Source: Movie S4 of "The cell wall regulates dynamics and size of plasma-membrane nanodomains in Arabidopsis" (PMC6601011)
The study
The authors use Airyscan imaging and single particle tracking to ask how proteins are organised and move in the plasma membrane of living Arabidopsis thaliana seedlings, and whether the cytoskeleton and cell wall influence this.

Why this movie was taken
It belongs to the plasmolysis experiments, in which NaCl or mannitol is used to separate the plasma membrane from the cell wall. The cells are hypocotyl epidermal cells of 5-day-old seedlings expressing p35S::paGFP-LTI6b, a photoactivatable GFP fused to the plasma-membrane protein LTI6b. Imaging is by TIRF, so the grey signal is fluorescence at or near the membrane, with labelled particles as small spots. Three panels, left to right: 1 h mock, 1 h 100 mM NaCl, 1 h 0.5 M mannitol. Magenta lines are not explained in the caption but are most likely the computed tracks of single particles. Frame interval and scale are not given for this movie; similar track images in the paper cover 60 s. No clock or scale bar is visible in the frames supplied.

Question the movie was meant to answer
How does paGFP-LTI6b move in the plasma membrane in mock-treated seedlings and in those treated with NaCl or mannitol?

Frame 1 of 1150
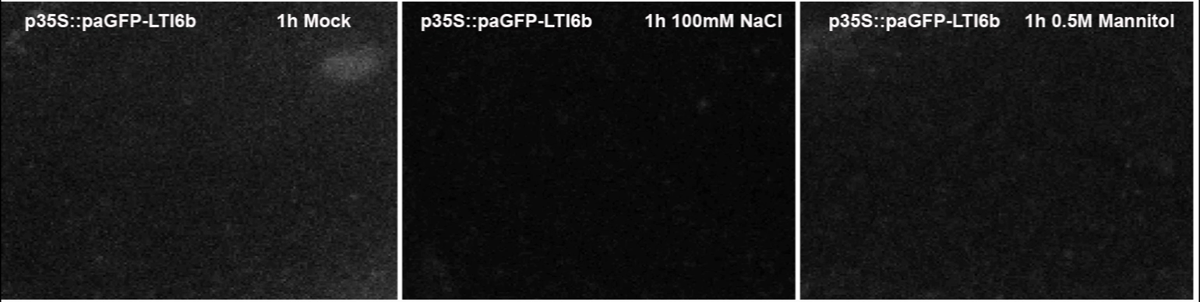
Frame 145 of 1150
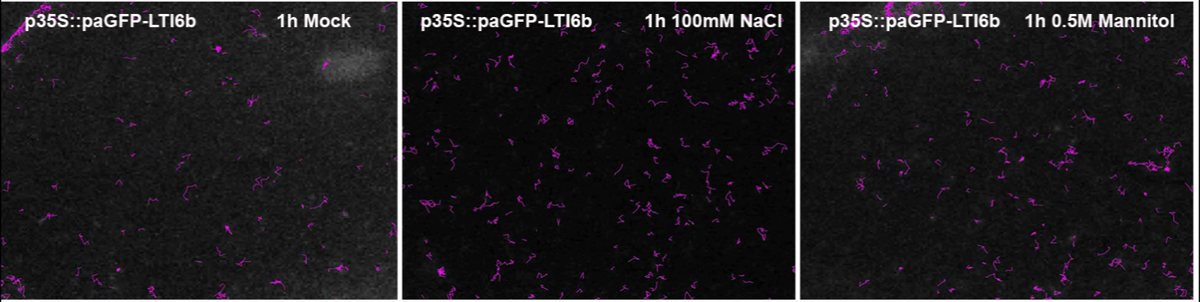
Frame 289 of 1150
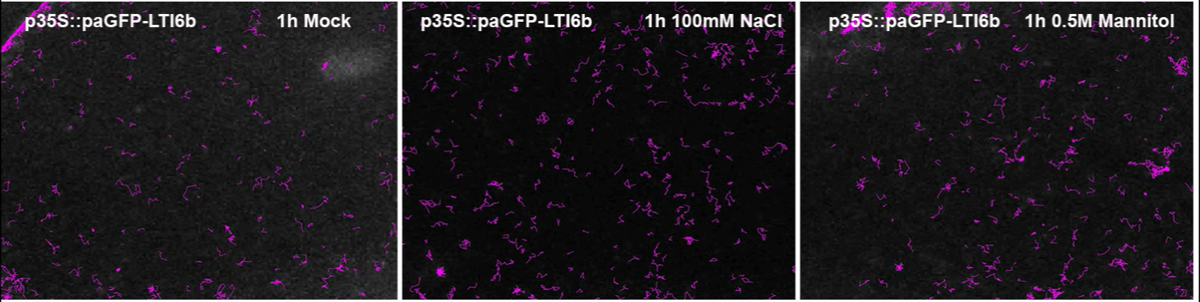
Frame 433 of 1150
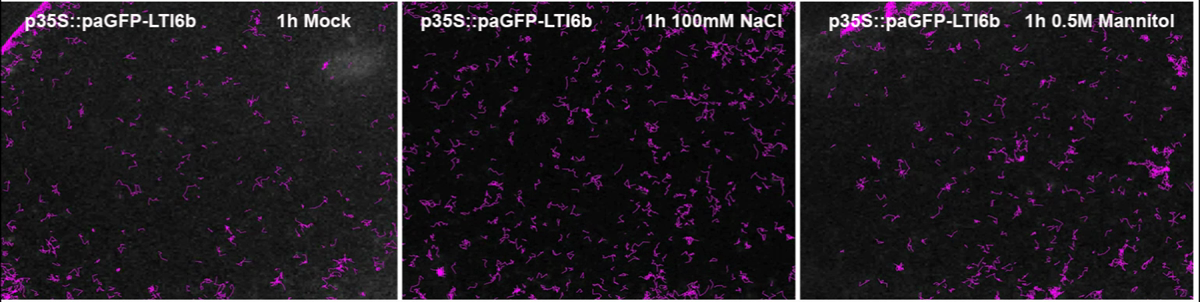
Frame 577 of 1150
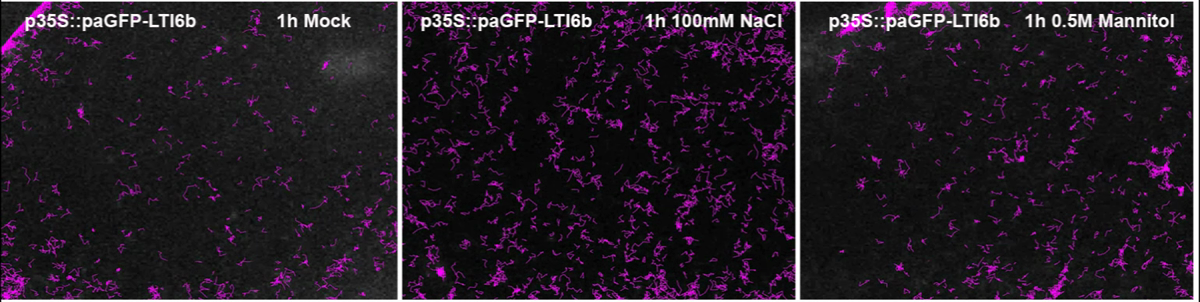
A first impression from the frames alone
The mannitol-labelled membrane is the same recording shown as a control in other movies of the paper. The earlier notes record that this cell's fluorescence matches, frame for frame, the LTI6b cell labelled mock in Movie S3, and that its tracks match the control cells of Movies S1 and S2. One membrane cannot be both untreated and plasmolysed, so its mock-like mobility cannot be read as absence of a mannitol effect. The panel also shows no sign of membrane retraction. Which label is wrong cannot be decided from this movie.

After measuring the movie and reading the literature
Movie S4 probably swaps mock and mannitol labels
The cell labelled as mannitol-treated in this movie is the same recording labelled as the mock control elsewhere in the paper, and a supplementary figure gives the movie's mock and mannitol cells the opposite labels, so the two were probably exchanged in the movie.

Movie S4 should let a viewer compare how the membrane protein LTI6b moves in an untreated cell and in cells treated with salt or mannitol. That comparison fails, because the mannitol-labelled panel is a recording the paper elsewhere calls mock. The original files, which would settle the labels, are not available.

The identity is secure. After masking tracks and removing each pixel's time average, the flicker in S4 'mannitol' matches S3 'mock' frame by frame: correlation 0.826 at the same frame, about zero otherwise, with 96 of 96 sampled frames picking their partner. Different cells or a shared camera pattern would not do this; other S4 panels give about zero. Tracks agree at 0.983 with S3. With the S1 and S2 control panels agreement is lower, about 0.78, and appears only once a vertical stretch is allowed (0.28 without it). Unrelated LTI6b cells reach 0.28 at most.

The first reader said that the wrong label cannot be identified from this movie. That holds for the movie alone; Fig. S5A points strongly one way. Its mannitol image is a crop of the cell that S4 calls mock (0.626, next best 0.242), and its mock image is a crop of the cell that S4 calls mannitol (0.51 to 0.53 across its copies, next best 0.166, highest rotated null 0.174; a check, images). So 2 of 2 panels carry opposite labels. That the movie, not the figure, is wrong is inference: the recording is labelled mock in S2, S3 and Fig. S5A, has no treatment label in S1, and is called mannitol only here.

Anyone judging the mannitol effect by eye should probably read the two labels the other way round. This does not show that the plotted result is wrong: the paper reports faster diffusion in mannitol from at least 12 cells per condition, and one cell cannot test that. Absence of visible retraction is uninformative without a wall stain or bright-field view.

Two related conflicts lower confidence in the file sorting generally. S6 shows one PIN3 recording as both NaCl and mannitol (0.968), although Fig. S5K shows visibly different images. S5 shows as DCB the PIN3 recording labelled mock in S6 and S2 (0.858 and 0.802). Reuse of the FLS2 mock under one label is ordinary.

The finding is real as a labelling error, with no new biology. No correction was found in three searches, which does not prove that none exists.

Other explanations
1. S4 is right and S2, S3 and Fig. S5A are wrong: about 0.03. Against: three mock labels to one; not excluded without raw files.
2. Wider file mix-up, so that the treatment of one or both S4 cells is unknown: about 0.05. For: conflicts in S5 and S6. Against: Fig. S5A shows a clean two-way exchange.
3. Two separate recordings that look alike, or a shared camera or compression pattern: below 0.001. Against: residuals match only at the same frame; other S4 panels give about zero.
4. One cell filmed before and after mannitol: below 0.001. Against: identical frame-by-frame fluctuations.
5. Biological reading, that mannitol leaves mobility mock-like: not testable from this panel.
The reader's 'no sign of membrane retraction' does not discriminate: no wall stain or bright-field view exists here.

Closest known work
PMC6601011 (source; opened passages, supplement, figures): same recordings; Fig. S5A carries the opposite labels, without comment. What is left beyond it is only the recognition that movie and figure disagree, and which way round. PMC3865442 (opened passages): review on the cell wall limiting membrane-protein mobility; background, nothing on this movie. Martiniere 2012 PNAS was not found in the search and not opened. No correction was found in three searches, only the first aimed at a correction; the search covers open papers only.

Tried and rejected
Shift-only overlap gave about 0.28 between S4 mannitol and S1 or S2; free axis scaling raised it to about 0.78. A first figure search returned no output; the narrower rerun worked. Figure points were digitised by eye after I had noticed a visual match, so the points are not blind; 18-panel search and rotated nulls limit this. Not run: diffusion re-estimation (one cell per condition cannot test a difference of about 13%); fluorescence test of S1 and S2 LTI6b; matching of Fig. 4A, Fig. 5D and Fig. S5K. A parallel mock/DCB exchange in S5 is therefore only a lead.

